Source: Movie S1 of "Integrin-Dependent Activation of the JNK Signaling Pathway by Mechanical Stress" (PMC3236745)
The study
The authors grow Drosophila S2R+ cells on flexible collagen-coated silicone membranes, stretch the membrane by vacuum from below (static, uniform in all directions, routinely 2.5%), and study cell shape, cytoskeleton and JNK pathway activity.

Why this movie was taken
To follow living cells at rest and then under stretch. Cells were transiently transfected with pMT-GFP-Tubulin (green, labels tubulin) and imaged by confocal microscopy, 40x water immersion objective, one image every 3 min. Single panel, two consecutive parts marked by on-screen labels: unstretched/resting (45 min), then stretched (60 min). The elapsed clock at top right reads 00:00:00 in the first frame and 01:00:00 in the last, and appears to restart for the stretched part; the date and time of day are at bottom left. Scale bar 10 µm. A grey outline, yellow arrowheads and an inset graph of a separate fluorescence lifetime measurement are added overlays, not part of the cell.

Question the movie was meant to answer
Do the shape and tubulin signal of the cell differ between rest and static stretch, and if so how and when?

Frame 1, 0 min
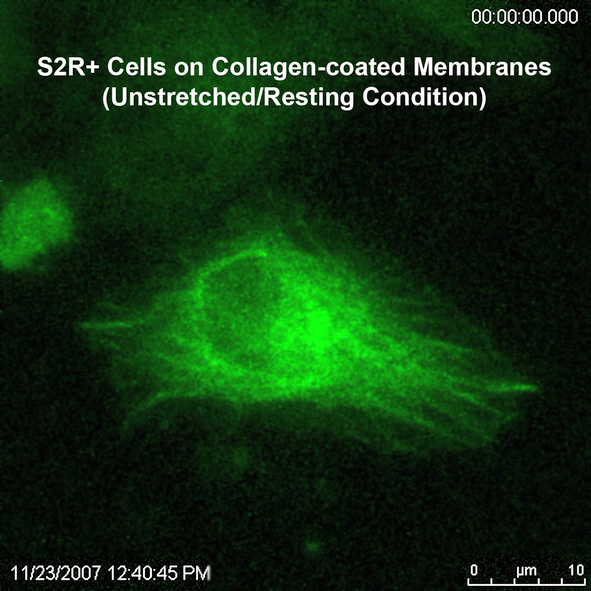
This is a single Drosophila S2R+ cell gripping a collagen-coated silicone sheet, with its microtubules reported by GFP-tubulin. Microtubules are polymers of tubulin dimers that grow and shrink at their ends, brace extensions and serve as tracks for transport. The GFP marks both polymer and free dimers, so diffuse glow is not all filament. Actin, adhesions and JNK activity are unlabelled here. Stretching the sheet should pull on the cell through its adhesions, and the experiment asks whether that load changes cell shape and tubulin distribution. This resting period provides the cell's own baseline.

At rest the cell is well spread and elongated, roughly 40 µm between its tapered ends. Microtubules, probably in bundles, run along the long axis and fan into both ends, with bright segments reaching the two tips. Tubulin is low in the nucleus, which appears as a darker oval with a bright rim of cytoplasmic tubulin. The strongest signal lies beside the nucleus, where microtubules may be dense or the cell simply thicker; it need not be a centrosome, because interphase centrosomes in Drosophila S2 cells are known to be weak organizers. The margin is faint and thin, and one frame cannot show whether it is advancing or retracting.

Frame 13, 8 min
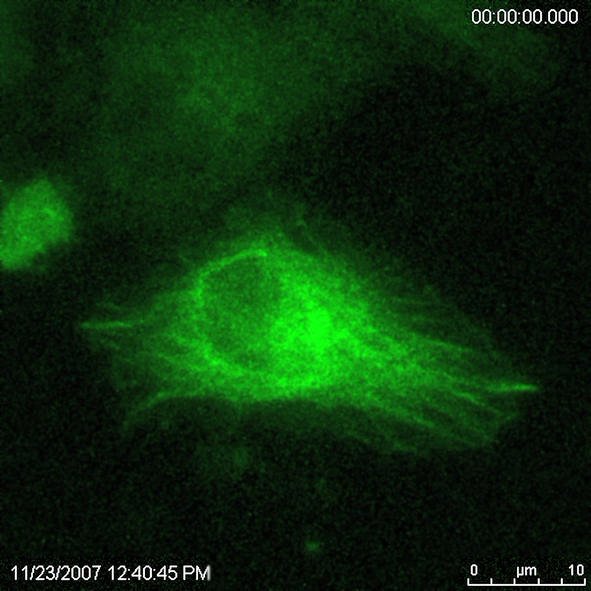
No living time has passed. The cell's own clock still reads 00:00:00 and its microtubules match filament for filament, so this is the same exposure held on screen. It cannot show that the cell was stable for 8 min, and the resting baseline is still a single time point.

The held image does clarify how the cell is built. The authors point to four corners, the two long-axis tips and two on the lower side, where microtubules run out close to the edge. These corners are probably where the cell grips the collagen, though adhesions are unlabelled. Their traced margin lies a few micrometres beyond the bright tubulin along much of the upper and lower sides, so the cell extends a thin, tubulin-poor border there. In spread S2 cells such borders are known to be actin-rich lamellae. Corner position and border width are therefore useful features to follow, first at rest and then under stretch.

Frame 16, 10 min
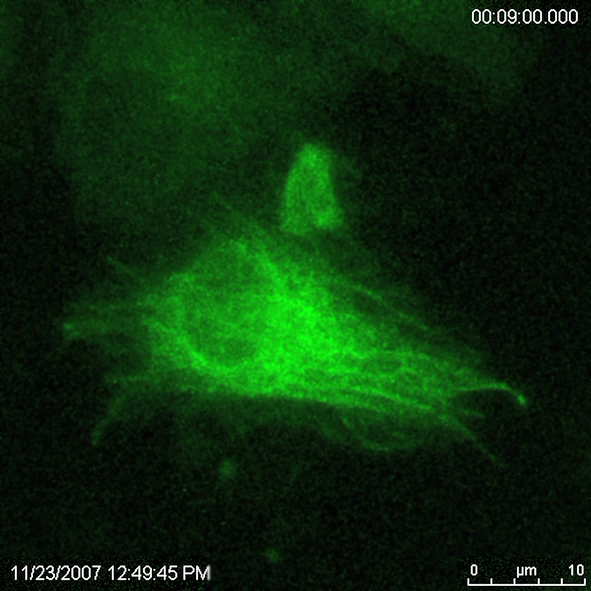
The resting cell keeps its overall form while remodelling its microtubules, so living baseline data now exist: 9 min by its own clock. It stays about 39 µm from tip to tip; a common shift of roughly 1 µm is probably drift. Within that shape, the straight bundle at one long-axis tip bends by 3 min and ends as a hook. The fan at the nearby lower corner gives way to curved loops and one outlying filament, while the opposite lower corner's process reaches slightly further out. Buckling probably reflects filaments growing or being pushed against a resisting edge; in S2 cells, kinesin-1 is known to slide microtubules. Bends and corner changes alone therefore cannot be read as stretch responses later. The nucleus is less distinct, perhaps from a focal change.

A small tubulin-positive body, about 5–8 µm and without resolved filaments, travels past the nuclear side, fastest before 6 min, changing shape. It could be a small motile cell or a loosely attached fragment.

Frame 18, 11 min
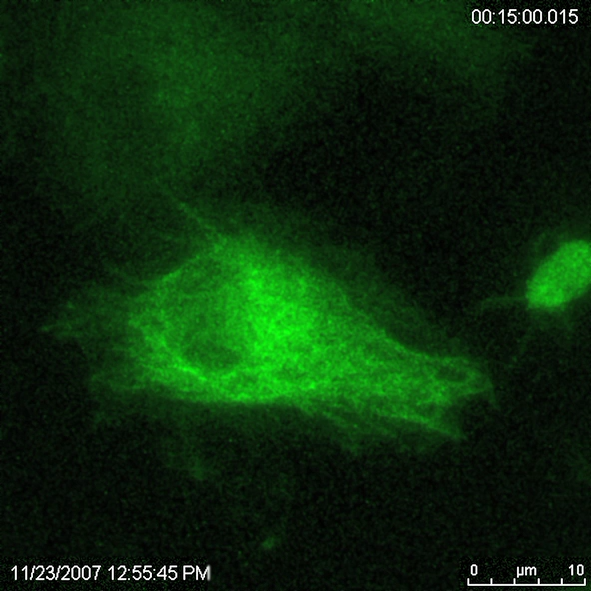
The resting cell rebuilds both ends without applied stretch, losing ground at one tip while roughly holding the other. The hooked bundle straightens by 12 min on the cell's clock, then disappears by 15 min, leaving a blunt end with looped microtubules about 3 µm further back. The nearby lower corner also draws in, and the opposite lower corner's process, still sharp at 12 min, fades by 15 min, by retraction or a focal change. The far tip and the nucleus shift together by 1–2 µm, so that end itself lengthens by less than 1 µm, although a thin microtubule-filled process grows out beside the nucleus. Tip-to-tip length falls by only about 1 µm. Local depolymerization, loss of grip or actomyosin pull could each explain the retreat. Tip loss alone will not signify stretch.

The small body, nearly halted at 9 min, sets off again: it brushes the cell's flank, then moves on at roughly 4 µm/min, now oval and trailing a thin tubulin-positive tail. This favours a crawling cell or motile fragment over passive drift. Its passage might have disturbed the tip, but one coincidence cannot show that.

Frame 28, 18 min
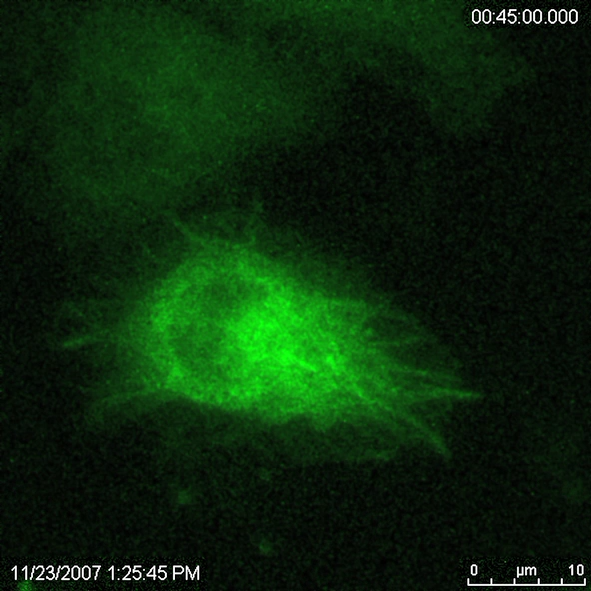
The resting cell regrows its lost tip within one 3 min step, later overextends it, then pulls it back, so its ends cycle without applied stretch. By 18 min on the cell's clock a straight microtubule bundle again runs out to a sharp tip, and by 21 min bundles converge into a full taper. By 36 min a thin process with a tubulin-bright knob has pushed out, making the cell about 41 µm long. Between 39 and 45 min that process retreats roughly 4 µm, leaving a tubulin span near 36 µm, with several straight bundles splaying into a broader end and toward the lower corner. Extension probably combines microtubule growth or sliding with a weakly gripped edge; the faster retreat suggests detachment and actomyosin recoil, though neither is labelled.

A microtubule strand splits the nuclear shadow at 24–30 min, but a single oval returns by 39 min, arguing against two nuclei.

Another small tubulin-positive body sits against the nuclear-end lower corner at 36 min and is gone by 39 min; the process there survives, so brief contact need not make this cell withdraw.

Resting length wanders by about 5 µm, whereas 2.5% passive strain would add only about 1 µm. Only a larger or sustained change could be credited to stretch.

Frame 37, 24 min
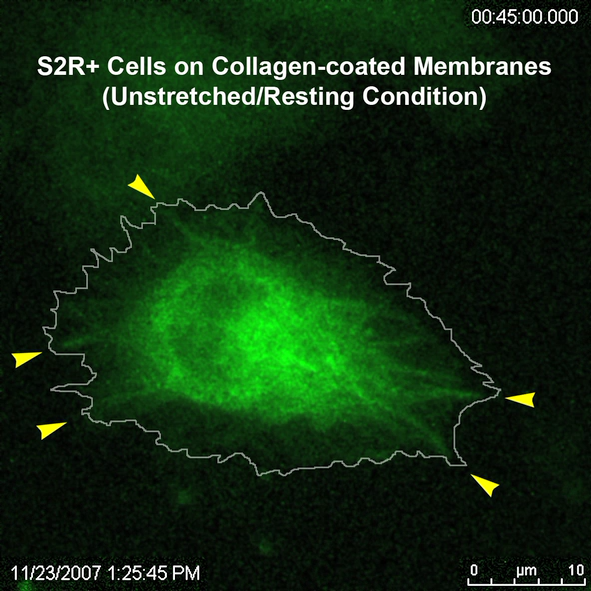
No living time passes here: the cell's clock stays at 00:45:00 and its microtubules are unchanged, so this is the closing state of the resting baseline, not evidence of stability.

The authors' tracing shows that the cell is still well spread, about 39 µm long and 24 µm across, against 41 by 24 µm in the first resting outline, and its traced area is only about 4% smaller. The outline includes thin margin beyond the tubulin at both ends, so the late shortening may partly be microtubule withdrawal rather than retreat of the cell edge.

The cell now has five marked corners rather than four, the new one on the upper flank beside the nucleus, where a fine microtubule strand points outward. Between the two corners at the end away from the nucleus, the margin curves inward. In other adherent cells, such arcs form when contractile tension pulls on an edge held at two grip points; that is probably so here, though actin and adhesions are unlabelled. A corner gained without stretch means corner number also varies at rest.

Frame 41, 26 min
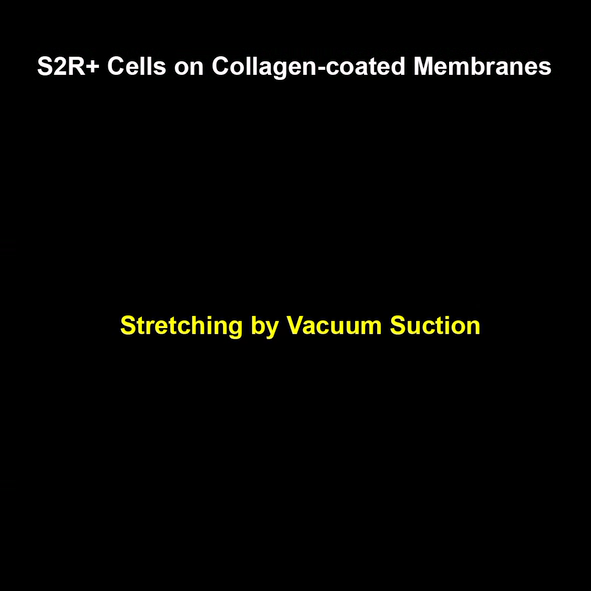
The stretch is applied here, but the cell is not shown: a title card announces vacuum suction, so its first response goes unrecorded. How long the gap lasts is also unknown, since no clock is visible.

Suction should strain the collagen-coated silicone equally in all directions, loading the cell through whatever grips it has. If this cell received the routine 2.5% and followed the sheet passively, its spread area would rise by about 5%, with no preferred direction and almost at once. In other adherent cells, such load is known to act within seconds to minutes on integrin-linked proteins, and then on actomyosin contractility and signalling; whether that happens here is not visible.

Timing and shape may therefore help separate the two. An offset already present when the cell reappears could be passive strain, resting drift or a focal change as the membrane moves, whereas a sustained change developing over later minutes would more likely be active remodelling.

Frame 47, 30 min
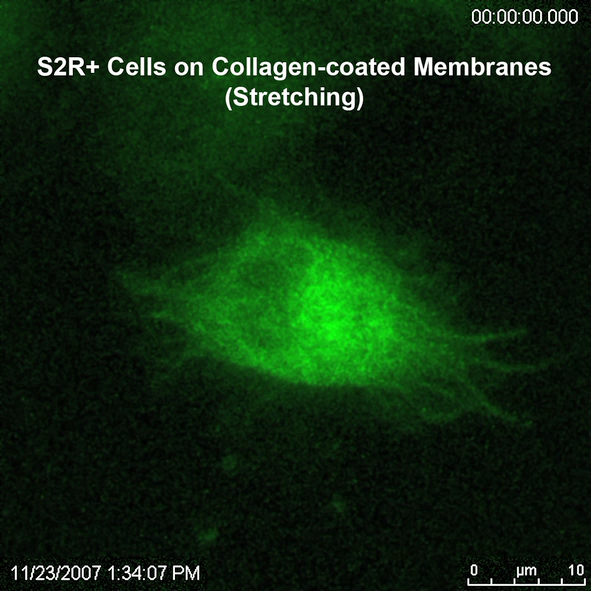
The cell is back in view at the start of the stretched series, still attached and spread, so the load has not torn it off the collagen. Its layout, including the fine strand leaving the upper flank beside the nucleus, suggests that this is the same cell. The time of day puts this image about 8 min after the last resting one; when suction came within that gap is unknown, so clock zero need not be the moment of loading.

Microtubules still reach both ends. Several separate, gently curved bundles extend beyond the body at the end away from the nucleus, and shorter ones splay from the other. Tip to tip the cell spans about 39 µm, matching the closing resting outline; a passive 1 µm gain would be lost within the resting wander.

The body has nevertheless changed. Its tubulin-visible footprint is about 13% smaller than at the close of rest and total tubulin signal about 15% lower, as much as was lost in the whole 45 min of rest, while the core beside the nucleus is no brighter and its filaments look hazier. Contraction in the unrecorded minutes could lift tubulin out of the imaged plane, but so could a focal change as the membrane moved. This is a new starting point that cannot yet be called a response.

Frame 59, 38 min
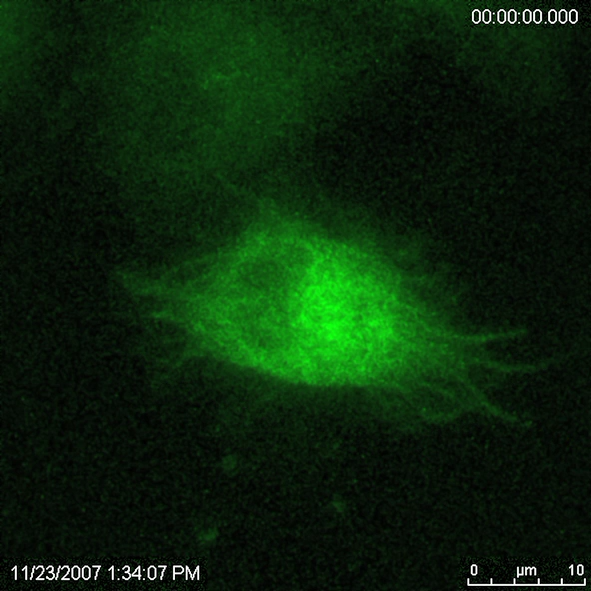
No living time passes here: the clock stays at 00:00:00 and the microtubules are unchanged, so this is still the first image of the stretched cell and shows no progressive response.

The authors' tracing keeps the length at about 40 µm, close to the closing resting outline of 39 µm, but encloses about 10% less area, roughly 550 against 610 µm². Uniform 2.5% strain followed passively should instead add about 5%, so whatever the sheet added is not visible as a larger cell. The cell may already have drawn its margin in during the unrecorded gap, but tracing a dim margin by eye, a focal change or resting wander could also account for it. The cell keeps five marked corners, which suggests that its main grip sites survived loading.

One local difference is clear. The margin between the two corners away from the nucleus, a single inward arc at rest, is now divided by a microtubule-containing process that reaches farthest out, leaving two smaller notches. An added grip point could produce this under contractile tension, but adhesions are unlabelled, and growth during the unrecorded gap need not have required stretch.

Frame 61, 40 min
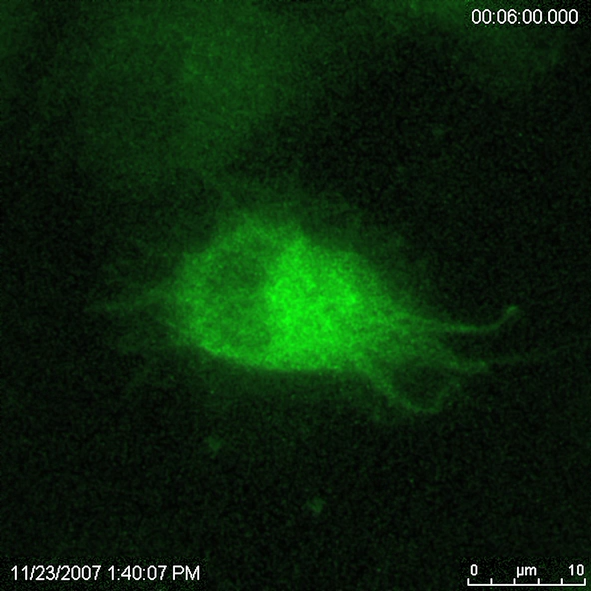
The stretched cell reorganises both ends within 6 min on its clock while its body stays gripped and spread. At the end away from the nucleus, the lowest microtubule process shortens slightly by 3 min, then by 6 min is replaced by a loop several micrometres further back. The upper process bends into a hook, and a faint middle one seems to lengthen. At the nuclear end, the lower of two splayed bundles lengthens as the upper disappears, leaving one taper. Local loss of grip, actomyosin pull or microtubule turnover could explain the retreat, and pushing against a resisting edge the hook.

The tubulin-rich body also begins to look more compact, its edge sharper near the nucleus. Cytoplasm may be thickening as the edge draws in, but a focal change would look similar. The body's shift of about 2 µm is largely matched by nearby particles, so is probably drift.

Length, about 42 µm including the faint process, stays near the resting range. Hooks, loops and tip loss also occurred at rest, so only the compaction, if sustained, would suggest a response to stretch.

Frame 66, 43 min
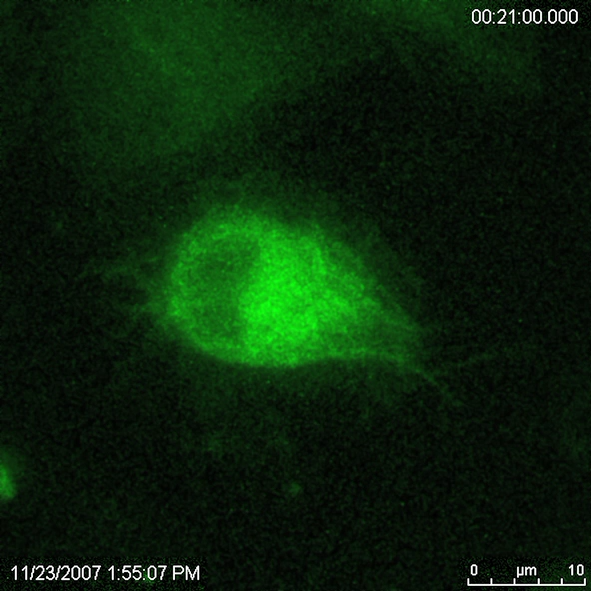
The stretched cell withdraws its far-end processes and loses much of its thin, filament-bearing margin, leaving a rounder, tapered body, so the compaction now looks sustained. Loss begins early: the faint middle process pulls back by 12 min on the cell's clock and persists as a thread. The hooked upper process straightens, shortens slowly by 2–3 µm, then disappears between 15 and 18 min. The lower processes are remodelled rather than lost, leaving one taper by 21 min. At the nuclear end, filaments splay and thin into weak strands as the body edge becomes smoothly rounded. Over this stretch the tubulin-visible footprint falls by about 12% and resolved filament signal in the margin nearly halves, while the bright core neither shrinks nor brightens; the cell is shedding its spread border rather than visibly packing tubulin into its centre.

Slow shortening followed by sudden loss suggests weakening grip and then detachment under actomyosin pull; microtubule depolymerization could also contribute. Threads still span about 35 µm, near the resting range, so the cell is narrowing its ends rather than fully detaching. The nucleus is also clearer, so a higher focal plane may exaggerate the rounding.

A small tubulin-positive body lies near the lower corner only at 15 min; any influence on the upper process's loss is uncertain.

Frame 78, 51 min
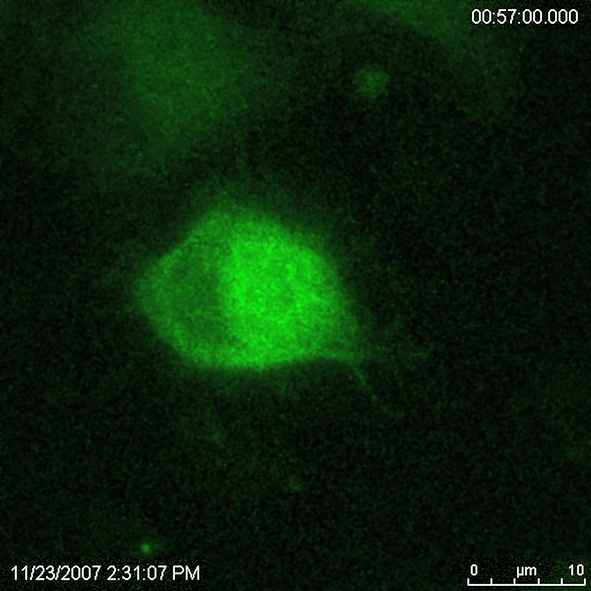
The stretched cell now pulls in most of its remaining extensions and rounds up. Its tubulin-visible span falls from about 35 to 22–25 µm, well beyond the 5 µm resting wander and opposite to passive stretching, so active contraction with loss of grip is likely. The two upper nuclear-end threads go by 33 min on the cell's clock, but a lower one is visible at 30–36 and again at 45–51 min before fading, so the nuclear end is not released all at once. The far end splays into several processes at 33 min, then its margin hollows and the taper thins to short spikes by 51 min and essentially one thread by 57 min. Such thread-like remnants resemble the retraction fibres that HeLa cells leave as they round after losing adhesion, under Rho-kinase-dependent contraction [PMC10165398]. The far side of the body draws in by about 2 µm and the nuclear side moves out by about 1 µm, but nearby particles wander as much, so this does not show which grips gave way first.

The tubulin-poor nucleus persists and no spindle appears, arguing against mitotic rounding. A focal change, light damage or hidden thin margin could contribute.

Small tubulin-positive bodies touch the nuclear end from 27 to 42 min, and one sits on it just as the upper threads vanish. Contact may have disturbed that end, but a similar contact at rest cost the cell no process.

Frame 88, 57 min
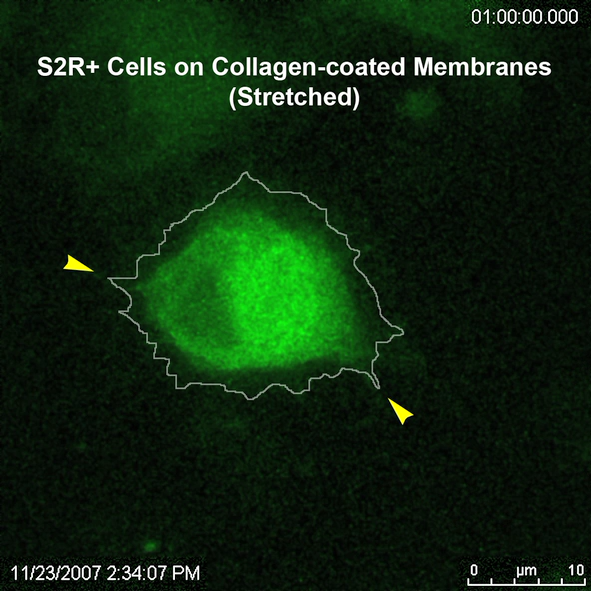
The stretched cell has nearly finished rounding up, and its last step is small. In the single 3 min step to 60 min on its clock, the far-end thread fades and seems to shorten, while a short spike appears at the nuclear end, so the edge still probes or is pulled out locally. The clock then stops, so the held view adds no evidence of stability.

The authors' tracing gives about 26 by 19 µm and 300 µm², against 40 by 23 µm and 550 µm² when stretched imaging began, and two marked corners instead of five. Because a thin border is included, the true edge has probably retreated, not just the microtubules, although out-of-focus haze could blur it.

At rest the ends cycled; under stretch they withdrew progressively. About half of the loss of tubulin-visible footprint was in by 21 min and the rest followed gradually, while most of the shortening from thread tip to thread tip came after 27 min. That slow course, opposite to passive strain, favours active contraction with loss of grip, perhaps through actomyosin. With one cell and no equally long unstretched control, light damage and contact remain possible; JNK activity is not shown.

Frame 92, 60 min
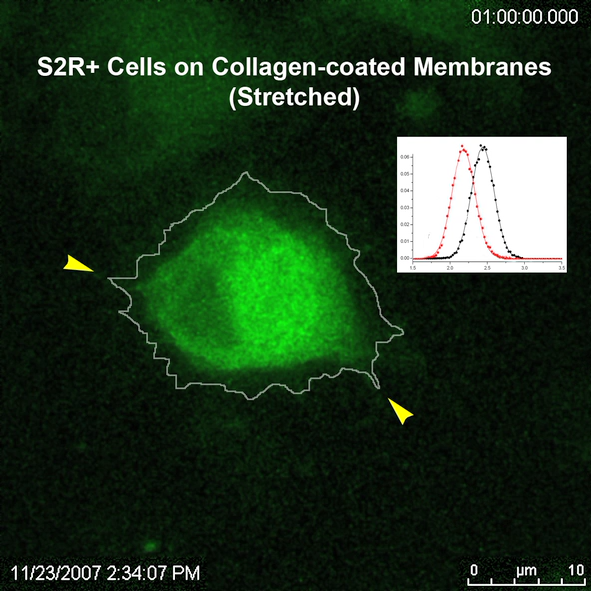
No living time passes: the stretched cell's clock stays at 01:00:00, and its rounded body, tubulin-poor nucleus and two marked corners are unchanged. The end state is therefore still one time point, and it cannot show whether rounding has finished or whether the cell could spread again.

The inset adds a separate fluorescence lifetime measurement, with two similarly broad distributions peaking near 2.2 and 2.45, probably in nanoseconds. Because the whole distribution is displaced rather than split into two peaks, most of the measured signal probably differs between the two conditions. In a FRET reporter, a shorter donor lifetime generally means more energy transfer. Given the study, this is probably a JNK activity reporter compared at rest and under stretch, but neither curve is labelled, and GFP-tubulin cannot supply that reading. The pairing suggests that rounding and signalling accompany each other; it does not show which comes first or whether one causes the other.

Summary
A *Drosophila* S2R+ cell keeps its spread shape by balancing grip on collagen against internal tension, while microtubules extend into its ends. GFP-tubulin shows the microtubules; actin and adhesions are unlabelled. At rest (0–45 min), the cell stays about 36–41 µm long while its ends cycle: one tip is lost by 15 min, regrows by 18 min, overextends by 36 min and retreats by 45 min. Its traced area falls by only about 4%.

The time-of-day stamps put about 8 min between the last resting and first stretched images; the moment of suction within that gap is unknown. At stretched 0 min the cell is still spread and about 40 µm long, but its traced area is already about 10% smaller, where passive stretching would add about 5%. Its ends remodel by 6 min, and by 21 min it has a rounded body with tapering threads. Most of these withdraw after 27 min, and at 60 min the traced cell is about 26 by 19 µm, 46% less area than at stretched 0 min, with a tubulin-poor nucleus. Active contraction with loss of grip probably drives this.

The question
Yes, shape and tubulin signal differ, but the movie answers only partly, because it cannot assign the cause. Compare rest at 0 and 15 min, elongated with many filaments in the margin, with stretch at 21 min, compact with thin threads, and at 60 min, rounded with almost none. The change is gradual: possibly begun before the first stretched image, about half of the later footprint loss by 21 min, and most tip-to-tip shortening from 27 to 57 min. What disappears is the thin, filament-bearing margin; the tubulin-bright core keeps nearly the same size and brightness from 6 min on. Total tubulin signal falls at a similar rate at rest and under stretch, apart from a 15% step across the gap, so bleaching and focus limit what dimming can say. The shape change exceeds the resting wander and opposes passive stretching. However, this is one cell, without a 60 min unstretched control; light damage, contact and focal change remain possible. The separate lifetime inset does not establish JNK's role.

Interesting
1. Resolved filaments in the margin fall by roughly 80–90% over the stretched hour, over half of it by 21 min, whereas filament contrast within the body hardly changes under stretch and had already slipped a little at rest. Microtubules may be carried inward with the retreating edge, or depolymerize there. Confidence in the marginal loss is high; confidence in depolymerization is low. Z-stacks, a plus-end marker such as EB1, and taxol under stretch would separate these.

2. Extensions are lost one after another, not together: upper nuclear-end threads go by 33 min, a lower one there lasts to about 51 min, and the far end thins to one thread by 57 min. Grips may fail one by one, passing load to the survivors; in HeLa cells, partial loss of adhesion triggers Rho-kinase-dependent rounding that loosens further adhesions [PMC10165398]. Moderate confidence in the order, low in the mechanism. Imaging talin or integrin with actin, plus traction measurements and Rho-kinase inhibition, would test it.

3. Small tubulin-positive bodies visit the cell: one passes at roughly 4 µm/min at rest, trailing a thin tail, another sits against a corner at resting 36 min, and others touch the stretched cell from 27 to 42 min. The corner touched at rest kept its process, so brief contact alone does not force withdrawal, though longer contact might contribute. Fairly sure they move, unsure of any effect. DNA and membrane labels, sparse cultures and timed contacts would test this.

